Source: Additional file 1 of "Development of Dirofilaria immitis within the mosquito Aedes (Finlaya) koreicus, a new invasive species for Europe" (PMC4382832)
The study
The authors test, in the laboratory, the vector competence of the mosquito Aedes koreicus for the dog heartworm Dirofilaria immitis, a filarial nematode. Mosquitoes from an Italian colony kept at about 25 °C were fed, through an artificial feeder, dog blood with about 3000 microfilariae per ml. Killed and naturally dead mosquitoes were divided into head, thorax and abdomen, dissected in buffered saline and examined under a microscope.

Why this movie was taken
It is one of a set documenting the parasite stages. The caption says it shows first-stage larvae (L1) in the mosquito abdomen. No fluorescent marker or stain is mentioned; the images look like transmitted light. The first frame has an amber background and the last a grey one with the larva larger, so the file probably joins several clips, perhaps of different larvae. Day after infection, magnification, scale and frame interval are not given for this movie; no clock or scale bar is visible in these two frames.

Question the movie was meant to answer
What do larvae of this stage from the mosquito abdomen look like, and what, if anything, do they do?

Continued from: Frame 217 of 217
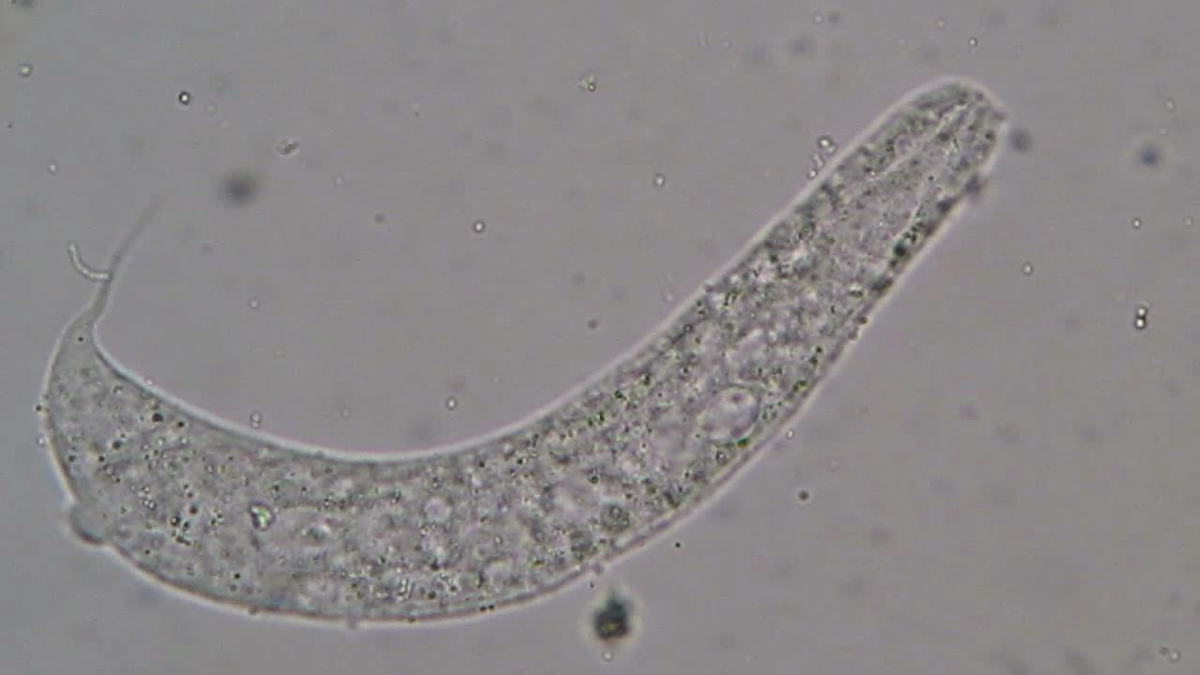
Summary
In competent mosquitoes, swallowed *D. immitis* microfilariae reach the Malpighian tubules, enter their cells, and shorten and thicken into sausage-stage L1s while organs form. Two moults then yield infective L3s. This movie samples the L1 step in larvae dissected from *Aedes koreicus*. It has no clock, so times are frame numbers.

The first larva, its far end against torn, lipid-rich host tissue, stays nearly still until about frame 29. It flexes its tail by frame 56, folds it and sweeps its whip-like end at frames 57–68, bends its hind body at about frames 66–83, and straightens again by frame 109. The mid-body shifts by only about a tenth of its width, so longitudinal body-wall muscle probably bends the hind end locally, while internal pressure, elastic cuticle and opposing muscle restore it. The larva also appears to roll as it bends.

At frame 110 the recording cuts to a free larva, perhaps another individual, with a granule-packed trunk, a presumed pharynx, and a whip-like tail. It is still at first. From about frame 150 its front creeps forward; its head twitches toward the convex side at frame 163, drifts further that way until about frame 191, and then holds. The hind half does not move, so this is local, though small.

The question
The movie answers the question partly. Its answer on appearance is good: frames 2 and 110–217 show stout larvae with a smooth body wall, granular interior and abruptly narrowed tail, matching the sausage-stage L1. Only the second larva shows the presumed head clearly.

On behaviour, frames 29–109 show bending and recovery of the tail and hind body without travel, good evidence that the first larva was alive. The second moves its head by only seven or eight hundredths of the trunk width in frames 150–217. That fits weak muscle action and a sluggish live larva, as described for cultured sausage-stage *D. immitis* (PMC7724712), but elastic release from the glass could mimic it. Abdominal origin comes from the caption; the frames cannot show which organ held the larvae, their age, or whether they would become infective.

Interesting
First, both larvae carry material near the presumed anus: a vesicle clump in the first, a small bulge in the second. From about frame 70, two lines inside the first larva converge on the clump's base, as rectal walls would. *D. immitis* keeps an anal plug until its second moult (PMC7724712), so the bulge is probably that plug; the clump may be plug material or tissue extruded by dissection. I am fairly confident of the shared position, less of a shared origin. High-resolution interference contrast of larvae inside intact tubules, before and after release, would test this.

Second, movement is confined to one end in each larva: tail then hind body in the first, head in the second. Muscle may work at the ends while the trunk is remodelling, but attachment to host tissue or glass could also restrain the rest. Confidence is low to moderate. Tracking free larvae of known age, and staining muscle actin, would help.

Third, the second larva has an oval body with a rounded centre about a third of the way back from the head, constant from frame 110. It lies on the same side as the presumed anus, probably ventral, which favours an excretory cell with its nucleus over a gut cell or vacuole. I am confident it is real, but not of its identity. DNA staining with optical sectioning would separate these.

